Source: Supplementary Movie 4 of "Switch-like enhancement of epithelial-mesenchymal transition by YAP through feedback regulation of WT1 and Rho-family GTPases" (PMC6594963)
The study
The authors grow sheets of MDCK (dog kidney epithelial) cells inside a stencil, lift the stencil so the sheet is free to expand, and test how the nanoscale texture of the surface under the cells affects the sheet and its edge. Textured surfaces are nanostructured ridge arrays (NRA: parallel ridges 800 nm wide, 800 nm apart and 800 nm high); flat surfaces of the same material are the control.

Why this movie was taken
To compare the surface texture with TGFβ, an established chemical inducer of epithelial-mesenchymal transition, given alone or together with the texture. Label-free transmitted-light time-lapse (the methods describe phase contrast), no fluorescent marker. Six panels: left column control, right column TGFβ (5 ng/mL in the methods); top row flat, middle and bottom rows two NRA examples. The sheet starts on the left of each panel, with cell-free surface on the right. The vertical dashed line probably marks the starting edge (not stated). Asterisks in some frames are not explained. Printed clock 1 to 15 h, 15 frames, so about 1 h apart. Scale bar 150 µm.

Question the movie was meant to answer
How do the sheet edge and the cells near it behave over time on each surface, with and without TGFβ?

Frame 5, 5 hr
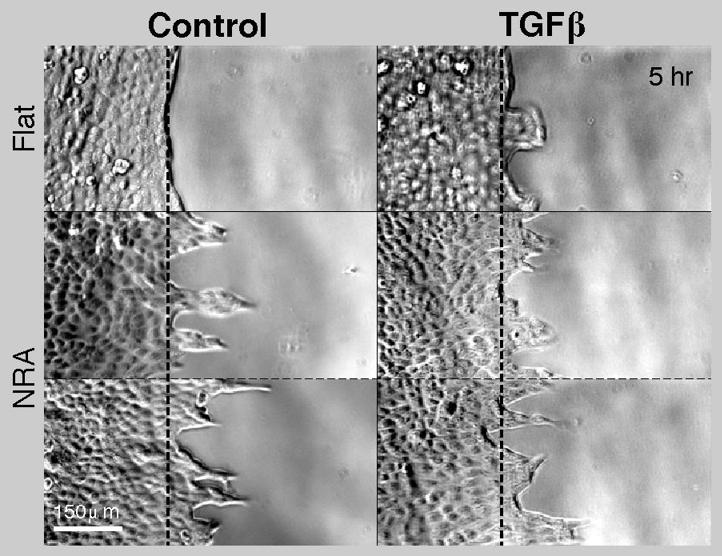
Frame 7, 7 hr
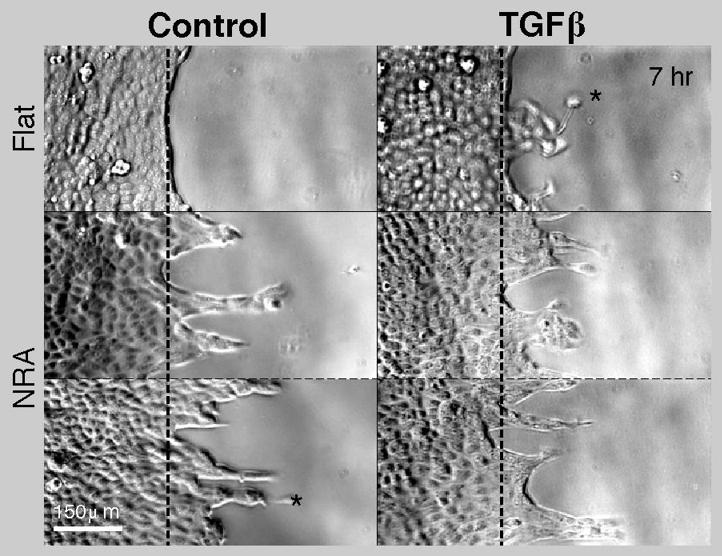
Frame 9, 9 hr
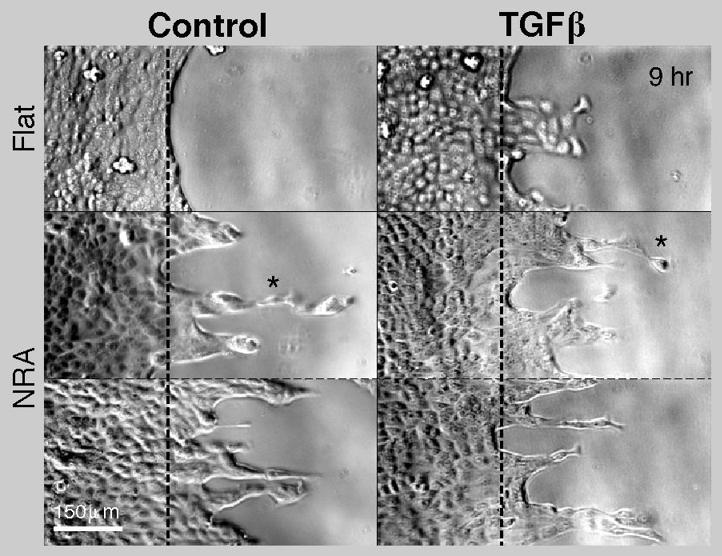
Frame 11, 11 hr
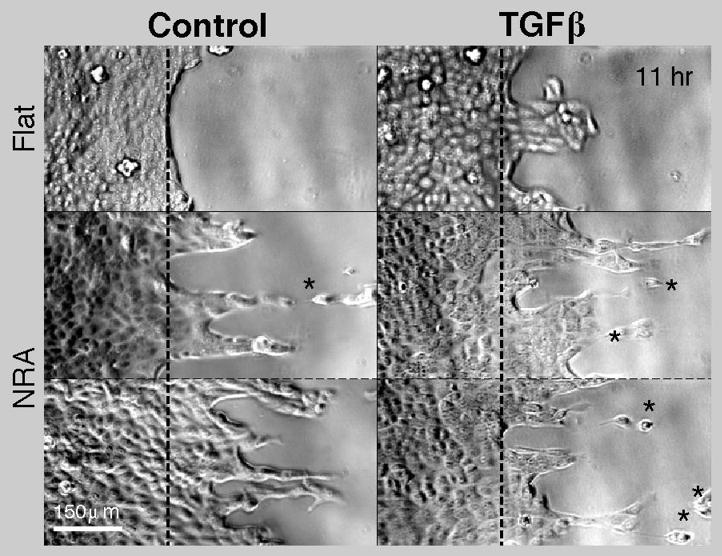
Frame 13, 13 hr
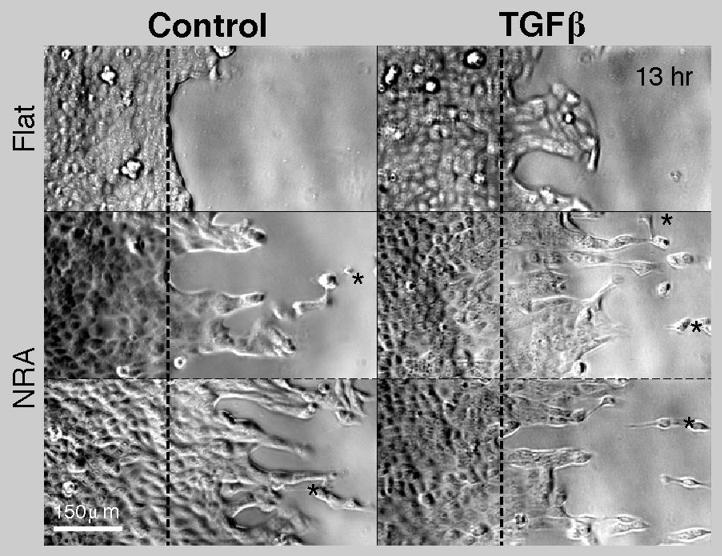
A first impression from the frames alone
A ridge finger without TGFβ breaks along its shaft, behind a cohesive moving leader group. Seen: the shaft, filled with cells at 7 h, thins into spindle cells with barely visible links at 8-9 h, becomes a thread at 10 h, and is open by about 40 µm at 11 h, while the leaders keep moving as a group. Known: E-cadherin junctions carry tension between leaders and followers. Inferred: failure is set by the weakest follower link and by followers arriving too slowly, not by the tip cell leaving through an EMT programme. That would make ridges a mechanical route to dissemination, with a group rather than a single cell as the released unit.

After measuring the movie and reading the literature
One ridge finger parts behind its tip
In one movie of kidney epithelial cells on a ridged surface without TGFβ, one long finger thinned and parted behind its front cells, but most of the cells that came loose in the movie did so singly, and the paper already draws and counts such releases.

The tests that would decide the mechanism, junction tension, E-cadherin and Snail in the neck cells, cannot be run on this transmitted-light movie. The one that could be run went against the general claim. Across the four ridge panels I count 13 first separations: 4-5 release more than one cell, 8-9 a single cell or piece. Without TGFβ the figures are 2 and 4 of 6, and only the finger in question shows an opened gap behind a group. The count is by eye, unblinded.

That finger does part. Its shaft is filled with cells at 7 h, about 15 µm wide at the thinnest place at 8-9 h, a real thread at 10 h (17.5 against 2.1 in an empty band), and a gap of about 31-43 µm at 11 h. The clearer static mark moves at most 0.4 px, though a second, weaker mark gave unsteady shifts. The tip advances at about 37 µm/h at 4-7 h and about 70 µm/h at 7-9 h, while the first narrow point of the shaft advances at about 16 µm/h. A front outrunning its shaft is therefore plausible; followers were not tracked one by one.

The cohesive moving group is not confirmed. The tip meets the panel edge at 10 h. Afterwards a trailing cell lies further back, a chain reaches towards the sheet at 13 h, and at least three pieces are present at 14 h. A faint streak at 11 h leaves a thin fibre possible, and the paired contrast test fails there because the asterisk lies in its control band.

The non-EMT reading is untested and the paper's population data lean against it: Slug and Twist in ridge fingers and vimentin along a finger at 8 h, and no dissemination after YAP knockdown; lower CDH1 mRNA and shorter velocity correlation on ridges. Weakened contacts and a speed mismatch probably act together; this is inference.

The paper already describes, counts and draws the event. Fig. 1a shows released clusters of two and three cells, Fig. 1d and 1f count events, and Supp. Fig. 5 marks them with asterisks. The nearest other paper I opened, PMC12410839, measures ruptures of one or more cells from strands in microchannels and models their dependence on adhesion and leader motility. What is left as new is one hour-by-hour description of a finger parting behind more than one cell. The five other movies opened end at 6 h and cannot test it.

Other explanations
1) Purely mechanical weakest-link failure without EMT-like change (the reader's account), about 10%. For: thinning precedes opening; more than one cell is released; cells appear to re-link. Against: Slug and Twist in ridge fingers and vimentin along the finger at 8 h; most events in the movie are single; no force measured.
2) Active departure of front cells by an EMT-like programme, about 22%. For: single cells in 8-9 of 13 events; markers above; YAP knockdown abolishes dissemination; the paper's reading. Against: in this finger the parting lies behind more than one cell, and pieces appear to re-associate.
3) Transient stretching along a crawling chain, so that the gap is a passing one, about 8%. For: faint streak at 11 h, chain at 13 h. Against: near-background gap at 11 h, separate pieces at 14 h.
Artefact by drift or splice: very unlikely (gradual sequence, first mark stable).

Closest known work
PMC6594963 (source, opened): same event class on the same surface, clusters drawn as released units, events counted; it names the finger tip and an EMT-like process.
PMC12410839 (opened at passages), the nearest other paper: cancer cells rupturing from strands in microchannels, with mean cluster sizes 1.4-4.8, single cells most common, and a model where stronger adhesion gives fewer, larger ruptures. Same: strands rupture by themselves and release singles or groups. Differs: cancer cells in confinement, not MDCK on open ridges.
PMC13568528 (opened at passages): leader-follower simulation giving fingers, singles and detached clusters from adhesion and leader motility. Differs: no experiment on ridges.
PMC9184589 and PMC5379206: abstract openings only; collective detachment in breast cancer, and tension in expanding MDCK sheets with HGF.
Left as new: only the hour-by-hour description of one finger thinning, parting behind more than one cell and apparently re-linking.

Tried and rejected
Drift or splice as the cause. First width band took in the neighbouring finger; repeated with a tighter band and connected components. The asterisk spoils the 11 h and 12 h control bands. Automated tip positions after 8 h touch the panel edge; 9 h was read by eye. 'A group is the released unit' as a rule: rejected by the count. Replication elsewhere: movies too short. The count is by one reader, unblinded, at 1 h intervals, so cell numbers per event and repeat separations of the same cell are uncertain.

